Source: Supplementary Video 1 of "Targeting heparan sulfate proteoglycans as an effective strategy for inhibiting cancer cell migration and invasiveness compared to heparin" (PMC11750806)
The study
The authors culture several human cancer cell lines and test how the peptide NT4, which binds heparan sulfate chains on cell-surface proteoglycans, and soluble heparin affect adhesion, migration, growth and colony formation.

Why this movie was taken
It belongs to the wound-healing (gap) assays. The text cites it for MCF-7 human breast adenocarcinoma cells. Cells were grown to confluence on both sides of a culture insert on collagen IV; removing the insert left a cell-free gap between two cell sheets. Single-panel phase-contrast time lapse in greyscale, with no fluorescent marker. There is no caption or treatment label; the cells are probably the untreated control, but this is unsure. The printed clock runs from 0 to about 24 h over 73 frames, about 20 min apart if evenly spaced (the methods state one picture every 10 min). Scale bar 75 µm.

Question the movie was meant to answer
How do the cells bordering the gap behave over time, and how does each cell's movement relate to that of its neighbours?

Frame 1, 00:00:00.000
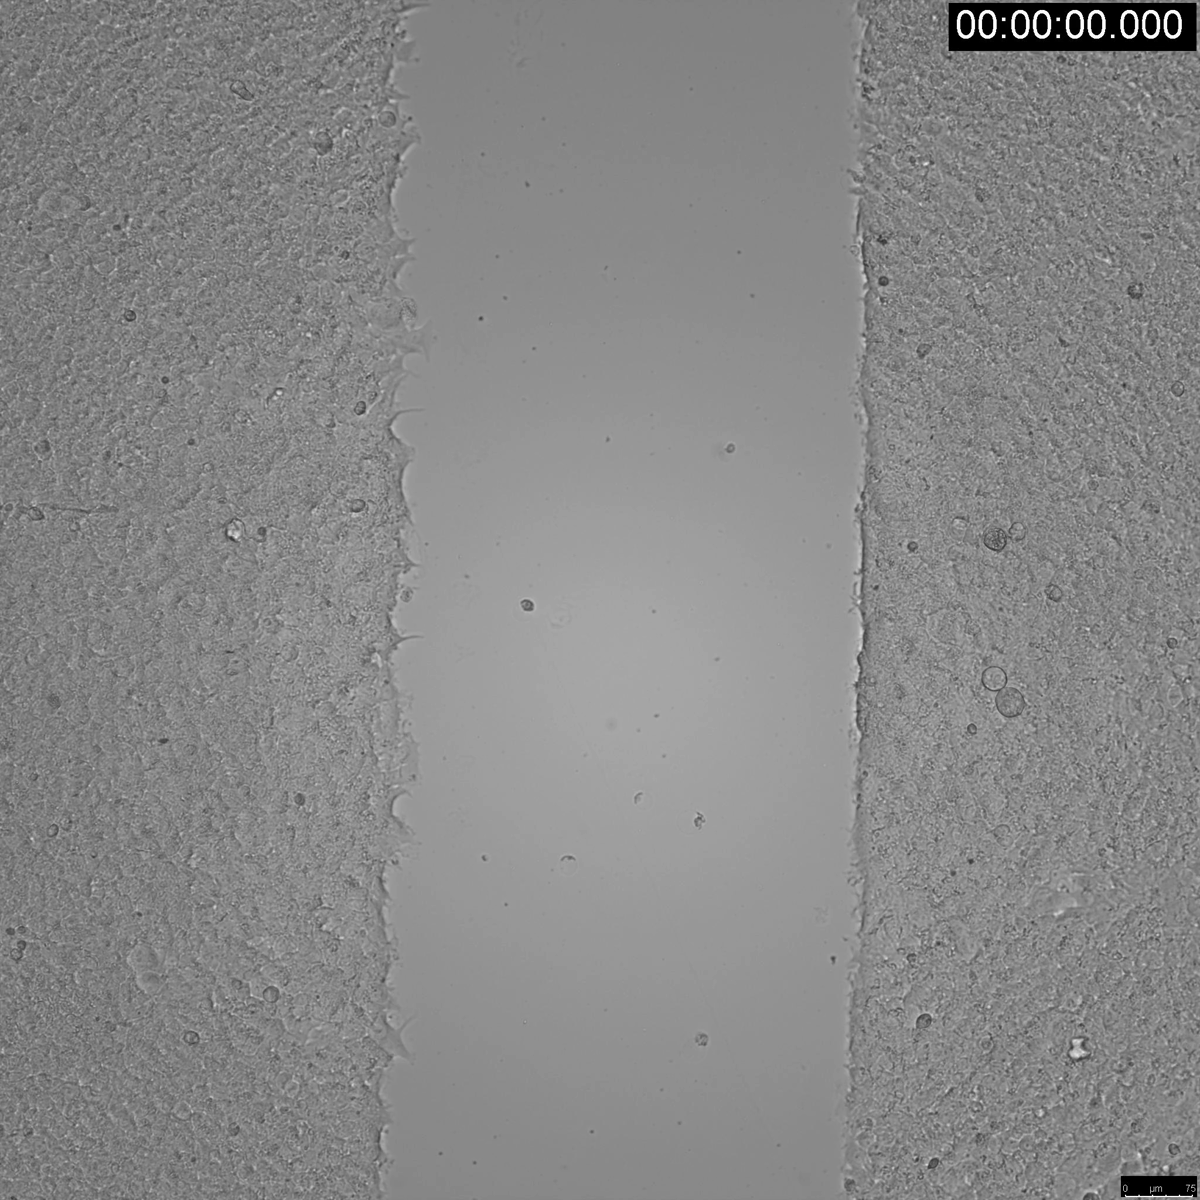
MCF-7 cells are epithelial breast cancer cells that hold on to one another through E-cadherin junctions tied to actin, and grip the collagen IV beneath mainly through integrins, with heparan sulfate proteoglycans helping to link cell surface and matrix. In epithelia like this, cells at a new free edge usually polarise, push out Rac- and Arp2/3-driven lamellipodia and pull on their neighbours through the junctions, so the sheet tends to advance as a unit. Loosening those junctions would instead let single cells leave. The experiment asks which applies here: whether border cells move alone or together, and how far the cells behind follow.

At time zero both sheets are confluent, with tightly packed cells whose boundaries are hard to resolve, and a nearly empty gap of roughly 500 µm separates them. The two margins differ. On the left, border cells already extend thin, pointed processes and flat veils, with smooth concave arcs between them, which suggests edges under tension between adhesion points. These could be early protrusions or attachments left behind as the insert came away. On the right, the border is straight and abrupt, with few protrusions, probably still shaped by the insert wall. Neither sheet has visibly invaded, and rounded cells on top may be dividing or dying.

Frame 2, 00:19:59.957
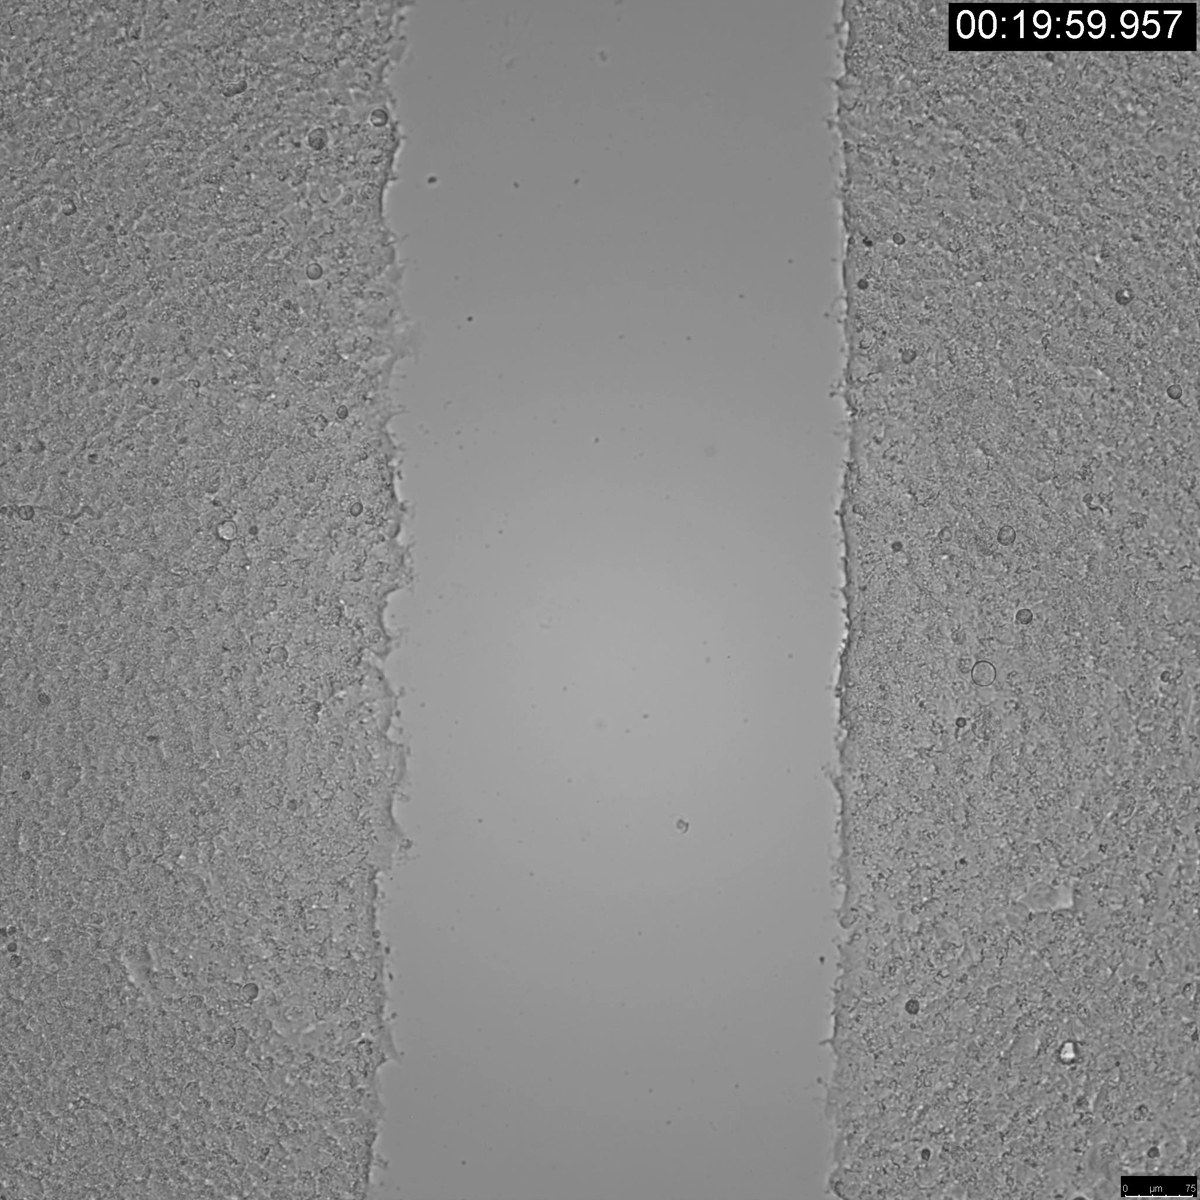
The border cells are reorganising their free edges before any steady advance. Once the slip of the whole field is discounted, the left front has gained only about 3 µm in 20 minutes, while the right has gained about 10 µm, largely as new protrusions, and the gap stays close to its starting width. On the left, many of the long pointed processes have shortened or gone and the deep arcs between them are shallower, with a ruffled, thin fringe in places. This favours the earlier idea that many spikes were adhesions stretched as the insert came away, which the cells now release or pull in, probably by actomyosin contraction. On the right, the once straight border has sprouted short knobs and small veils along much of its length, probably early actin-driven protrusion.

No cell has broken away, and rows behind show no clear flow. Several rounded cells have shifted or vanished, as have some bodies in the gap, so at least these were loosely attached rather than part of the sheet.

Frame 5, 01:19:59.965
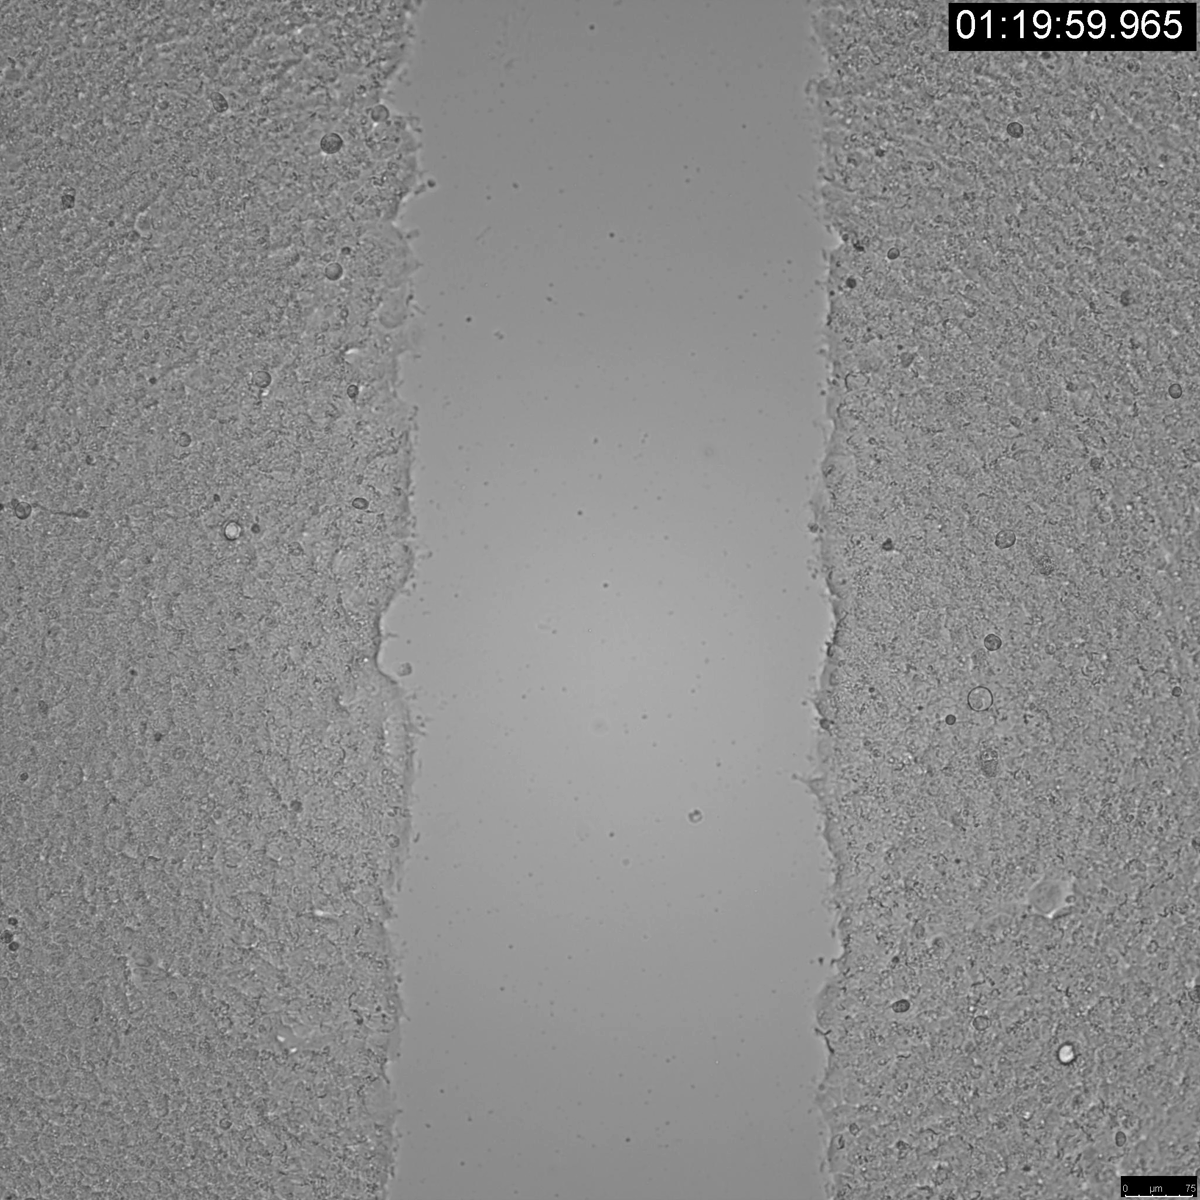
Both border rows have moved from reorganising to advancing. The gap has narrowed by about 30-35 µm in an hour, with each front contributing roughly 16 µm. The right-hand border cells have replaced much of their steep, insert-moulded rim with flat, scalloped veils and short spikes. They are probably spreading onto bare collagen by Arp2/3-driven actin growth anchored through new integrin adhesions.

The left front advances unevenly. Broad stretches several cells wide bulge forward together, while a smooth concave notch between two of them stays put and so lags behind. Its arc suggests cells still joined and under tension, perhaps through a shared actomyosin cable, although weak local adhesion could also hold them back.

No border cell has clearly detached, which favours moving together. The rows up to roughly 150 µm behind already creep toward the gap at about 5 µm per hour, whereas cells more than about 300 µm back are still. So the early gain is not front-row spreading alone; followers nearby are already drawn along or crawl on their own, and the deep sheet has not yet joined in.

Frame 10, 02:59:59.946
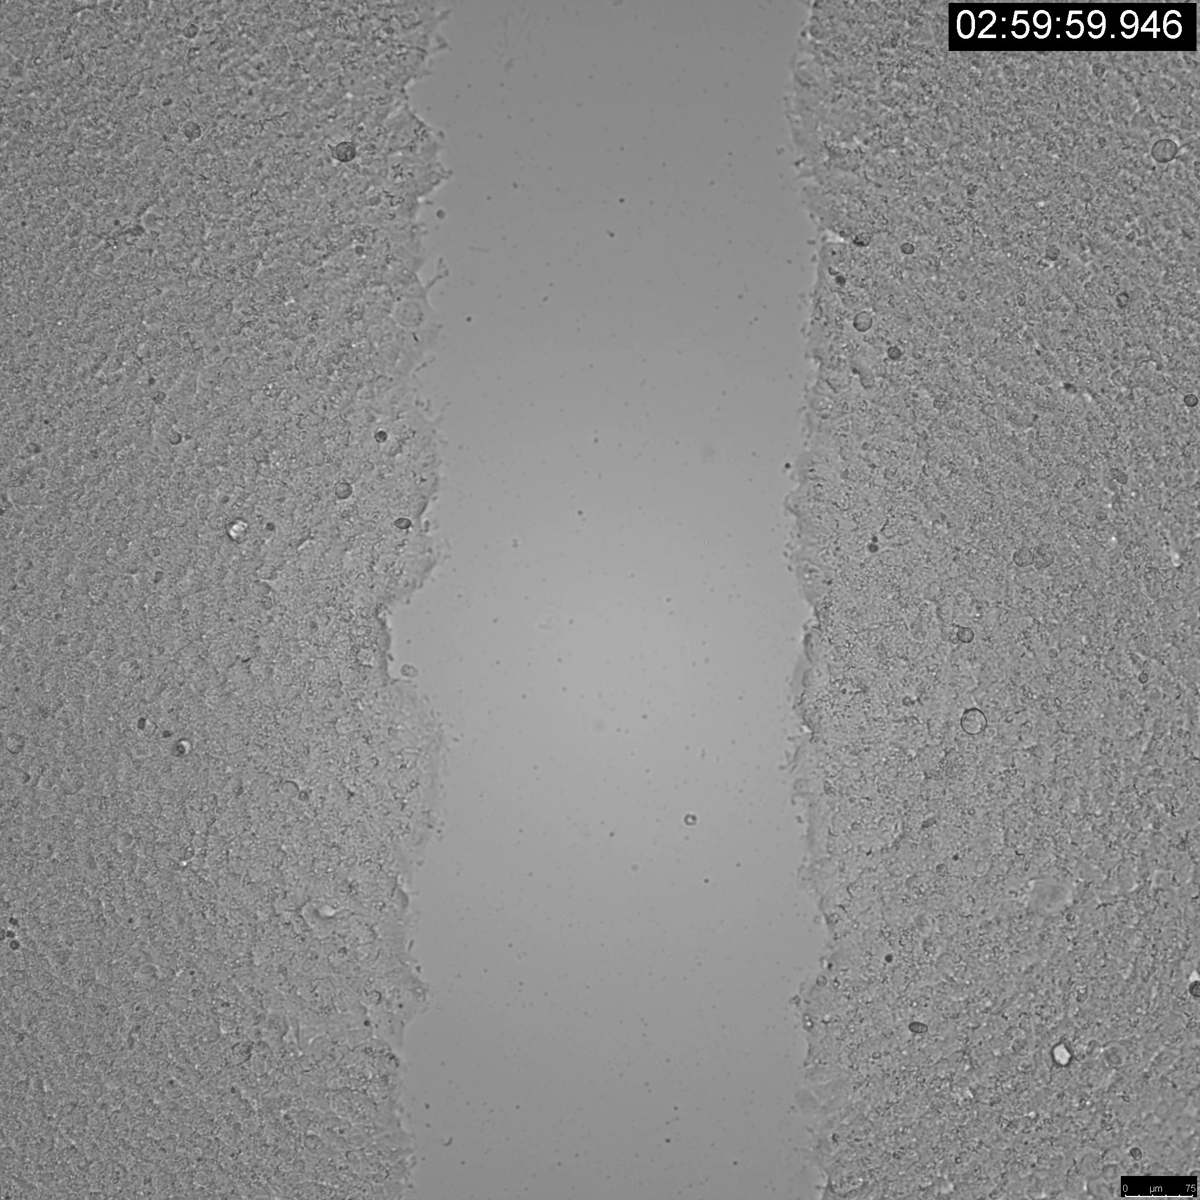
Both border rows are now crawling steadily onto the collagen while staying joined to their neighbours. Over 100 minutes each front gains roughly 20-25 µm, about 12-15 µm per hour, and the gap narrows to about 400 µm. The fronts have now advanced, in total, by more than a typical MCF-7 cell width. Granular cell bodies sit close behind the thin veils, so whole cells advance and not only their margins.

This movement fades with depth but reaches further back than before. Cells some 200 µm behind either front now creep toward the gap at about 2-3 µm per hour, while the deepest rows are almost still. Movement therefore seems to spread rearward from the free edge, with cells in between probably stretching or flattening. The large round body about 150-200 µm behind the right front shifts independently, so it is probably loose on top and says little about the sheet.

The left notch has barely advanced while its neighbours moved past it, making it deeper and more angular. A contractile cable strong enough to close it is therefore not evident; poor local adhesion or little protrusion could explain the lag. Small fans and spikes project elsewhere, but no border cell has clearly separated.

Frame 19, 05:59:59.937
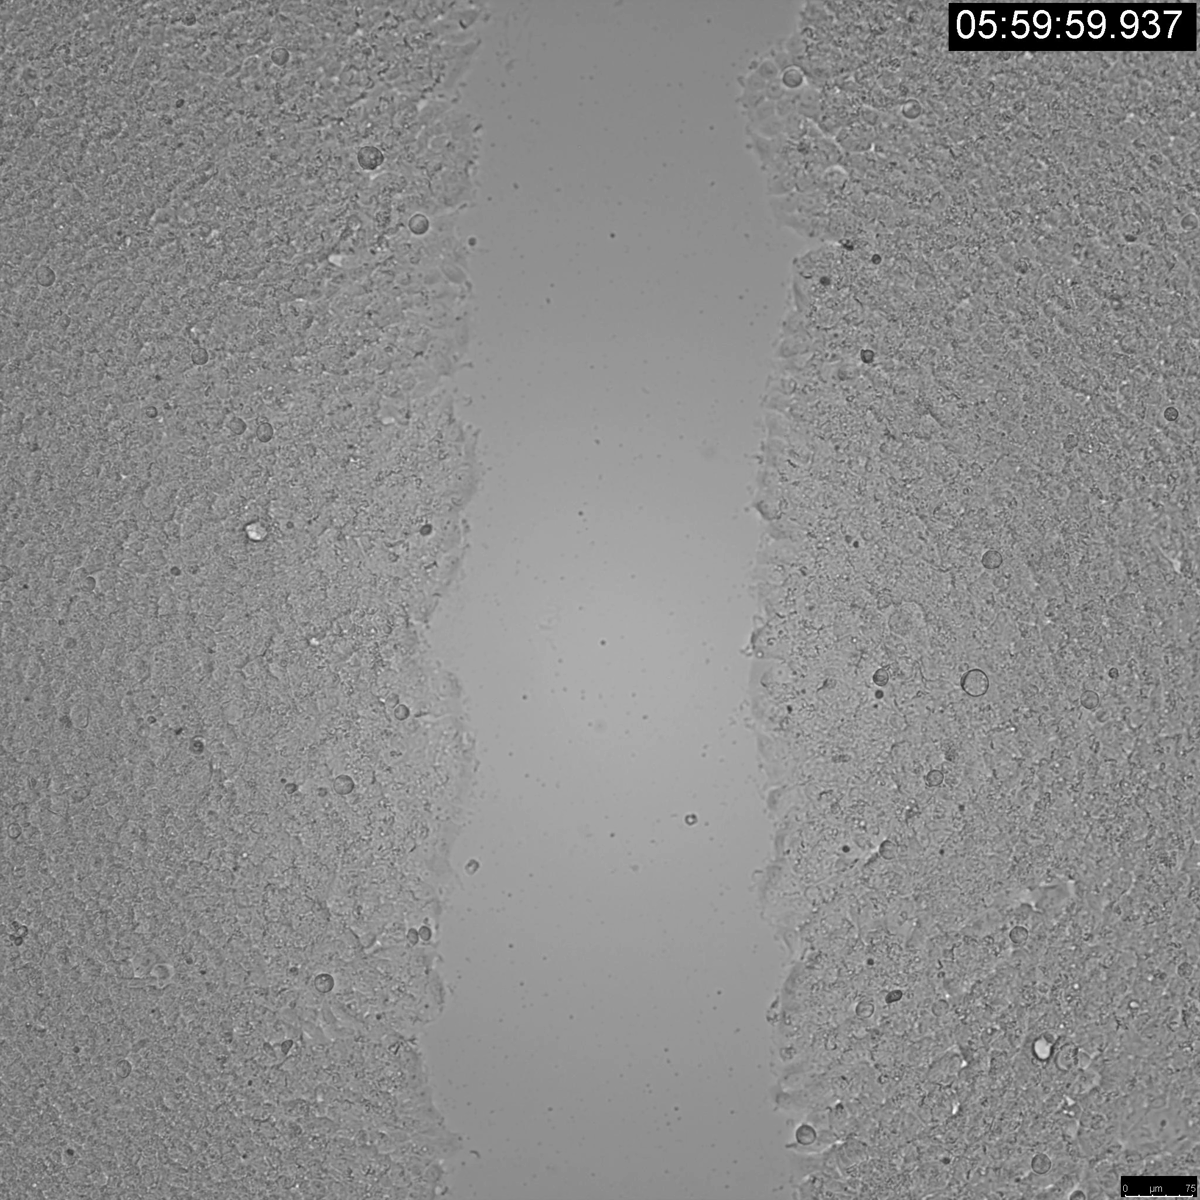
The two sheets keep closing as connected fronts, and the movement now reaches well behind the border rows. Over three hours the gap narrows from about 400 to 330 µm, each front gaining about 40 µm, or 13 µm per hour, so the pace is holding.

Small bodies carried in or on the left sheet shift toward the gap by about 25 µm near the front and 15-20 µm some 200-260 µm behind it, and the sheet itself is creeping even 350-450 µm back, where it was nearly still before. On the right, followers also flow forward, less with depth. This graded, rearward-spreading motion suggests that border cells tow followers through E-cadherin junctions while the cells between stretch, although followers may also crawl on their own.

The left notch finally advances, mostly after 4 h, yet remains a sharp V between its flanks. Neighbours may have pulled its cells along, or their own protrusion recovered. Just behind that front, a rounded cell gives way to two small touching bodies at 4:40 that flatten by 5:00, strong evidence for division inside the moving margin. One round body ahead of the left front slides along the edge without spreading, so it is probably a loose cell. No border cell has clearly left to migrate alone.

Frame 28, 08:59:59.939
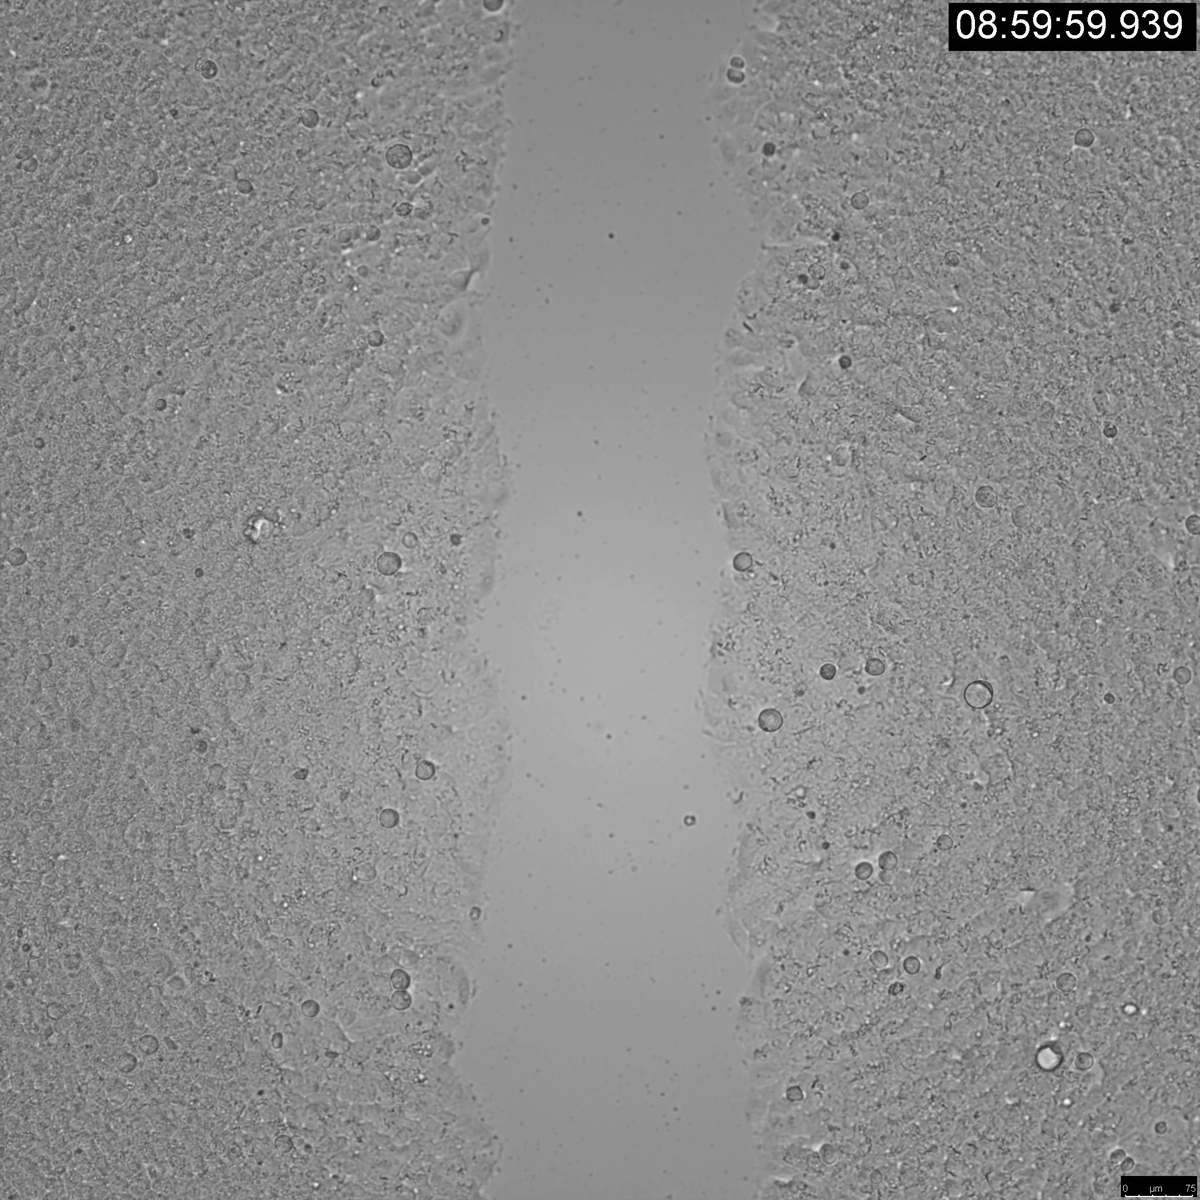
The sheets keep closing as joined fronts, with no clear sign of slowing. The gap narrows from about 330 to 255 µm; the left front gains about 30-40 µm and the right about 40 µm, or 10-13 µm per hour. Cells at the margins flow forward at roughly 9-13 µm per hour, those 100-150 µm back at about 6, and those 250-350 µm back at only 1-3. Movement therefore still fades with depth without stopping, so deep followers keep creeping although loose bodies lying on them may hardly shift.

The sharp notch in the left edge stalls until about 7 h 20 min, then advances faster than its flanks and nearly straightens the edge. Neighbours probably tow its cells; a contractile cable is again possible but unseen.

More rounded cells appear near the fronts, some paired. One at the right border rounds up by 7:00, shows a bar across its middle at 7:20 that looks like a metaphase plate, becomes two small round bodies at 7:40 and has flattened by 8:00. That sequence is mitosis at the front itself, with the daughters quickly respreading in the border. The left front has caught up with the sliding loose body, and no cell migrates off alone.

